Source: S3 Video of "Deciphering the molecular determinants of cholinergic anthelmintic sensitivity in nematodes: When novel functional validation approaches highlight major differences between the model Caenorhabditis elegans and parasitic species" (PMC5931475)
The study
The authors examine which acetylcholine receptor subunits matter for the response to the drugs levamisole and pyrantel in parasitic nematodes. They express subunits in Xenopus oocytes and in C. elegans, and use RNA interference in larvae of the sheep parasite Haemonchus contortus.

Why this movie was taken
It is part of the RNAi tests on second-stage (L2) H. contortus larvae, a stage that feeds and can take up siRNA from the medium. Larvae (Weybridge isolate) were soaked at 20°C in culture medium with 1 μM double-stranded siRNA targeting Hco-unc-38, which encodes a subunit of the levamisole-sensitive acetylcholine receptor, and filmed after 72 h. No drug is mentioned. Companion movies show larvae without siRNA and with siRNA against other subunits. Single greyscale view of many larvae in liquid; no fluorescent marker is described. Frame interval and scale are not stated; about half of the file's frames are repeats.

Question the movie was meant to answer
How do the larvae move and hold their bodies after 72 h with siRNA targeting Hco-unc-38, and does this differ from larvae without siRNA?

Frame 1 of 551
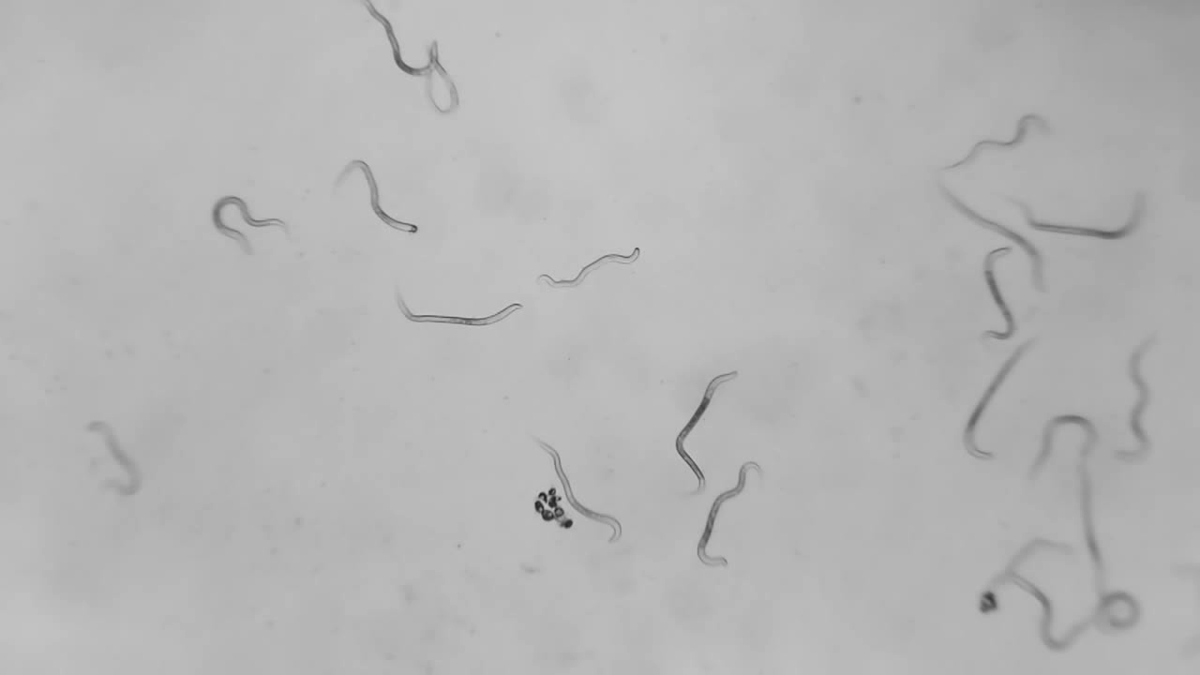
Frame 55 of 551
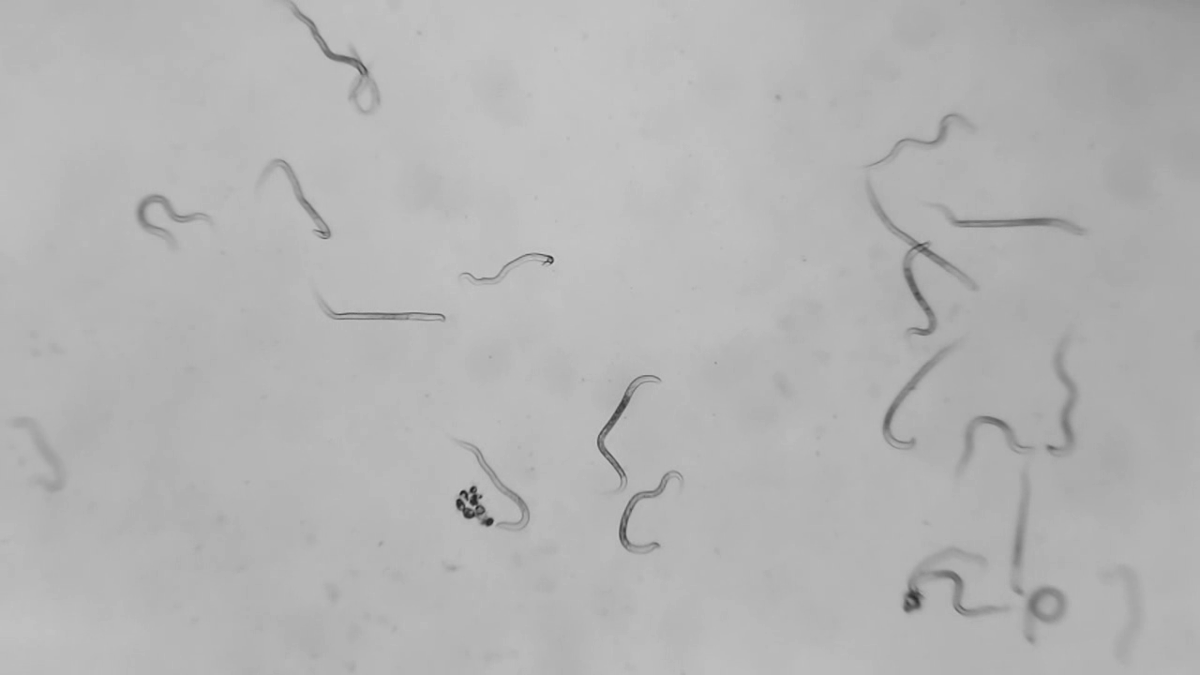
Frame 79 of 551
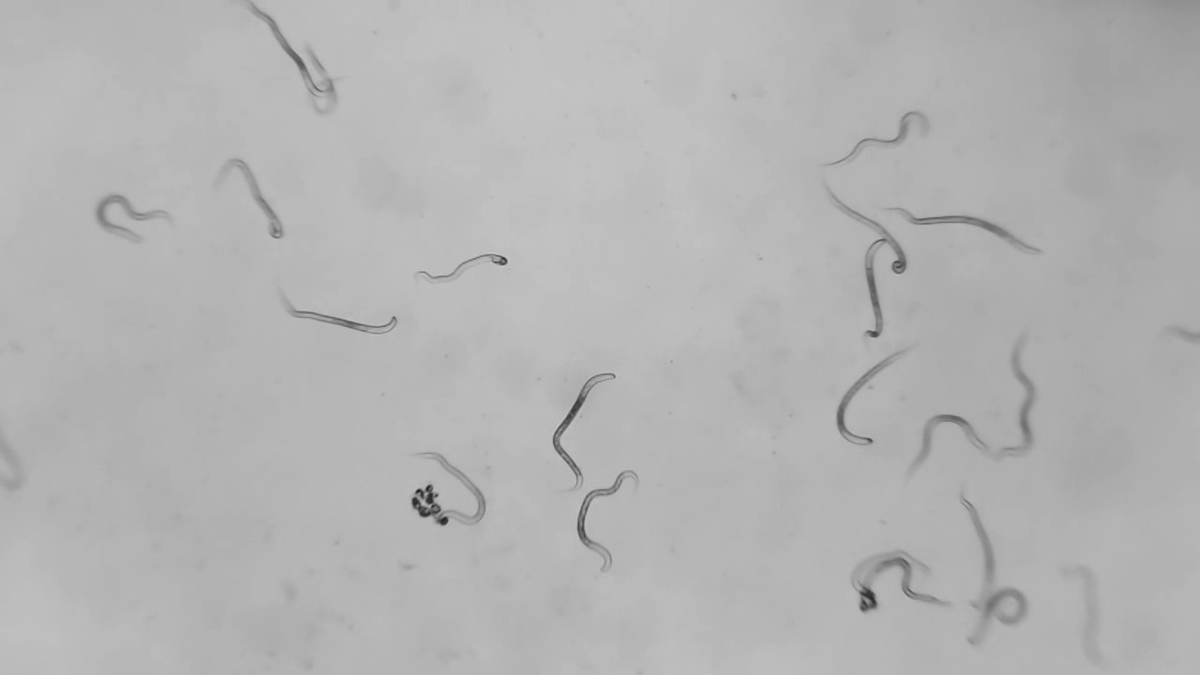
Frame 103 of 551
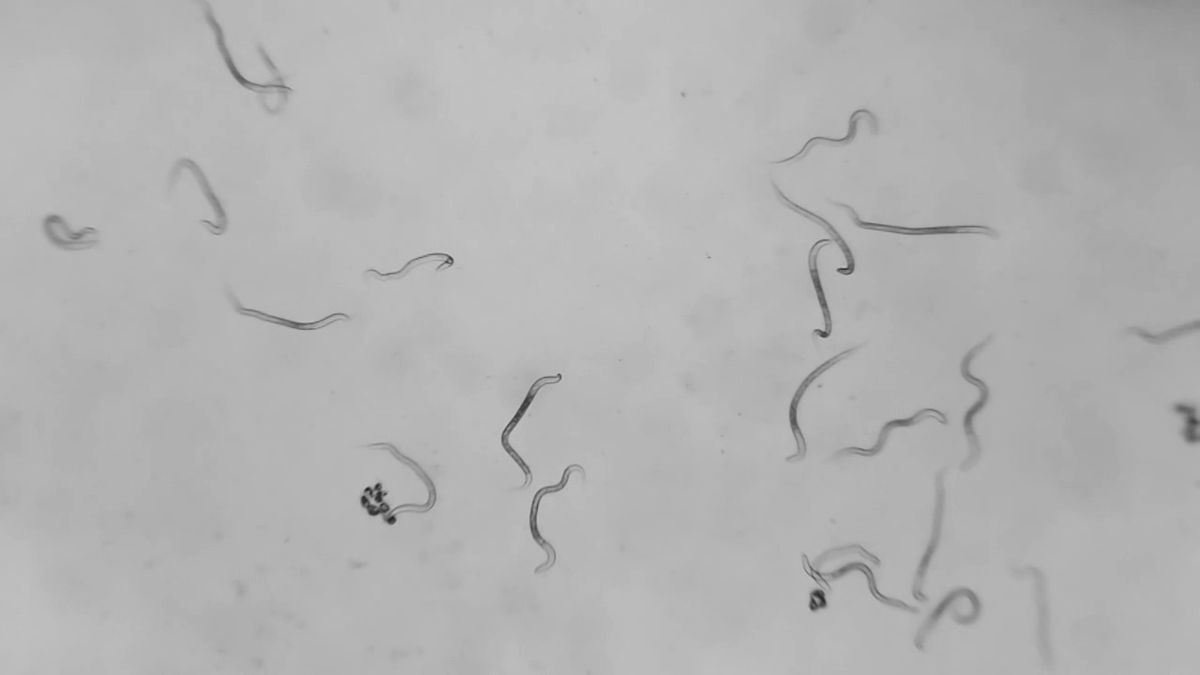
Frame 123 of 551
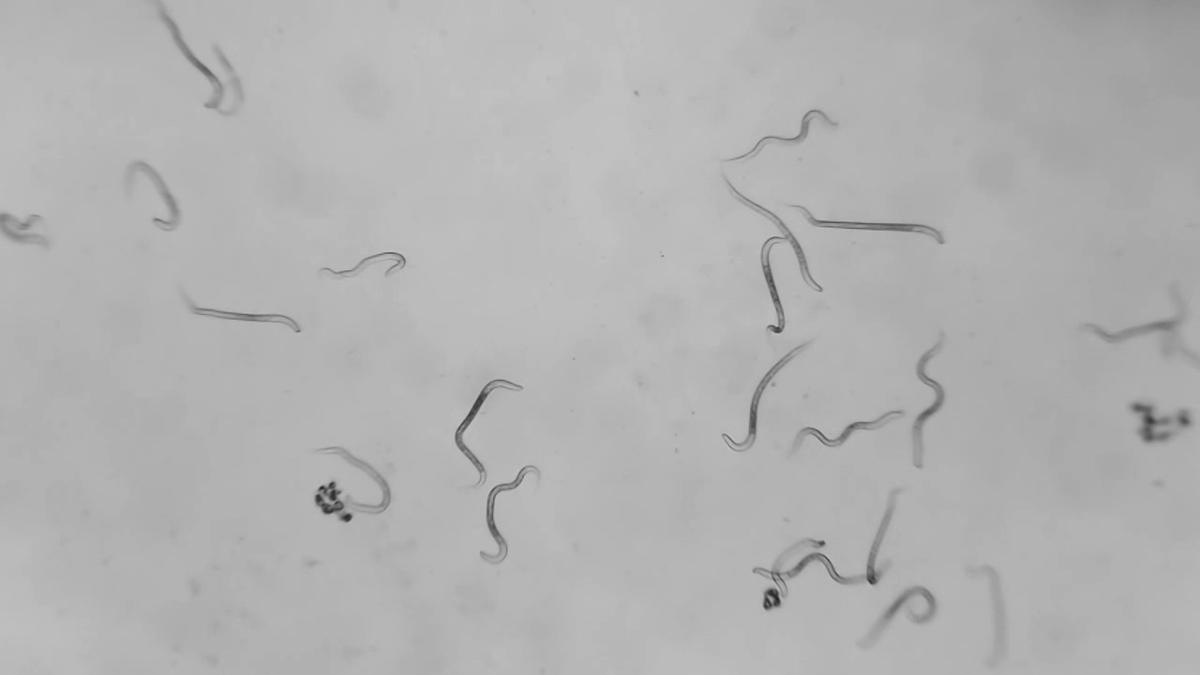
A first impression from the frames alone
Activity looks almost all-or-none: one larva swims with a near-normal rhythm while most hardly engage the trunk. Frames show one larva alternating whole-body bends about every 16 frames and gaining well over a body length on the debris. Most of the roughly twenty others only hook and unhook their ends. The earlier companion-movie comparison gave 4% clear shape change over 8 frames here, against 53% without siRNA, 13% with unc-63 siRNA and 55% with acr-8 siRNA. A graded loss of muscle receptor might be expected to slow or weaken every larva's bends. Inference: loss of UNC-38 may instead lower the chance that the locomotor state is entered, or knockdown may be nearly complete in most larvae and absent in one.

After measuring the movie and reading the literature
One larva swims; others barely or slowly bend
In one filmed field of worm larvae treated to silence a muscle receptor gene, 1 of 17 measured larvae swam almost normally and 16 changed shape little over short times, but 9 of those 16 clearly bent their trunks slowly, so an on/off switch is not shown and the cause is untested.

First, what cannot be tested: there is one clip per condition, no gfp-siRNA movie and no transcript level for any single larva, so neither the cause of the slowing nor a two-state mechanism can be decided here.

What is seen: in this field of H. contortus larvae, 72 h after siRNA against the muscle acetylcholine-receptor subunit UNC-38, one animal stands apart. It enters from the lower edge, throws alternating bends about every 16 frames, reaches a clump of debris and works its way past it. I traced midlines and measured shape change over 8 frames, which ignores stage drift and magnification. This larva scored 0.84 rad; the 16 others that could be separated scored 0.12-0.29. The first reader's percentages also hold: 3.9% of windows show clear change, against 66% without siRNA, 16% with unc-63 and 54% with acr-8 siRNA.

That the rest hardly use the trunk holds only in part. Over 64 frames, 9 of the 16 bend the mid-body by 0.5 rad or more; the other 7 show about 0.16-0.36 (by eye). One larva rises from 0.20 to 0.47 rad partway through, which could be an intermediate or a change of state. The apparent two modes depend on a single animal: remove it and one cluster fits better.

The simplest reading is slow, weak bending in 16 of 17 larvae, as partial loss of a muscle receptor would give, with one larva little affected. Several results count against it. Near-still larvae also occur with acr-8 siRNA (5 of 23 tracks below 0.3 rad), which the paper finds harmless to motility. This clip is not distinguishable from the unc-63 clip, for which only 7 tracks were clean (p=0.28). Labelled siRNA reached the gut of every larva. A field effect therefore remains open, although gfp siRNA left bulk migration unchanged.

The source paper already reports at least 50% uncoordinated larvae and migration at about 69% of control. A mixture is thus expected, and this field looks more severe than the population. Activity per larva is not plotted in the figures opened. Mixed, graded motility after RNAi has been scored worm by worm in Brugia. A lower chance of entering swimming would need larvae seen to start or stop; none of 17 was. In C. elegans high cholinergic signalling promotes quiescence, which does not favour it. I put that reading at about 6%, and the finding as a modest case of a known kind.

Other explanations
(a) Lower chance of entering a locomotor state (first reader), about 8%. For: one larva in a clearly different mode; one other larva speeds up from 0.20 to 0.47 rad within the clip, which a change of state would also give; C. elegans has swim/quiescence states linked to cholinergic signalling. Against: 9 of 16 others are bending slowly rather than quiet; 0 of 17 was seen to start or stop full swimming (the swimmer keeps bending through the debris); in C. elegans HIGH cholinergic signalling promotes quiescence.
(b) Near-complete knockdown in most, none in one, about 12% as a literal two-class claim. For: the 0.84 v 0.29 gap. Against: rests on 1 of 17 animals; no per-larva transcript data; population migration falls only about 31%.
(c) Field or culture condition unrelated to siRNA (crowding, floor contact, time since disturbance, choice of field), about 18%. For: one clip per condition; no gfp-siRNA movie; control differs in magnification and holds few larvae; slow larvae in S5. Against: S5 is active overall (median 0.38) and S4 is also slow.
(d) Tracking, focus or frame-rate artefact, about 2%: the swimmer is plain by eye and the same measure finds active larvae in S2 and S5.
Probabilities are judgement, not computed.

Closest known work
Nearest: PMC5931475 (source, opened): same larvae and knockdown; at least 50% uncoordinated, lower migration. Left as new: only the per-larva distribution in one clip (1 of 17 fast) and that many slow larvae still bend the trunk slowly.
PMC3009605 (opened): Brugia malayi L3 after Bm-cpl-1 RNAi, scored worm by worm on a 1-5 scale; 67% still at 4-5, plus slow, kinked, partly paralysed worms. Same: mixed, graded motility after RNAi. Differs: gene, species, delivery.
PMC2834598 (opened): wild-type C. elegans alternate between swimming and quiescence over minutes; high cholinergic signalling promotes quiescence. Same: two activity modes. Differs: no receptor knockdown; direction opposes the proposed mechanism.
PMC6083452 (only one passage returned): levamisole receptors carry less than 20% of ACh conductance in C. elegans yet matter for locomotion.
PMC7478975 (abstract only): power-law active/inactive episodes in C. elegans.
Brugia unc-38/unc-29 RNAi with impaired motility is known only as cited by the source; not found by search.

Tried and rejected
Full-frame differencing (dominated by stage pan). Full-resolution registration ran out of memory, replaced by a 3x-reduced one. First midline run stopped after two movies; S4 and S5 rerun separately. Clustering with and without the swimmer: two modes vanish without it. Half-plateau time constants for the trunk were scattered (4 to 96 frames in S3, 8 to 32 in S5), so a clean slowing factor could not be given. No consistent rhythm period in slow larvae. Tests on larvae/tracks: S3 v S5 p=9e-6, v S2 p=0.004, v S4 p=0.28; one dish each and possible repeats, so descriptive only. Whether the swimmer stops at the debris: it keeps bending and passes.

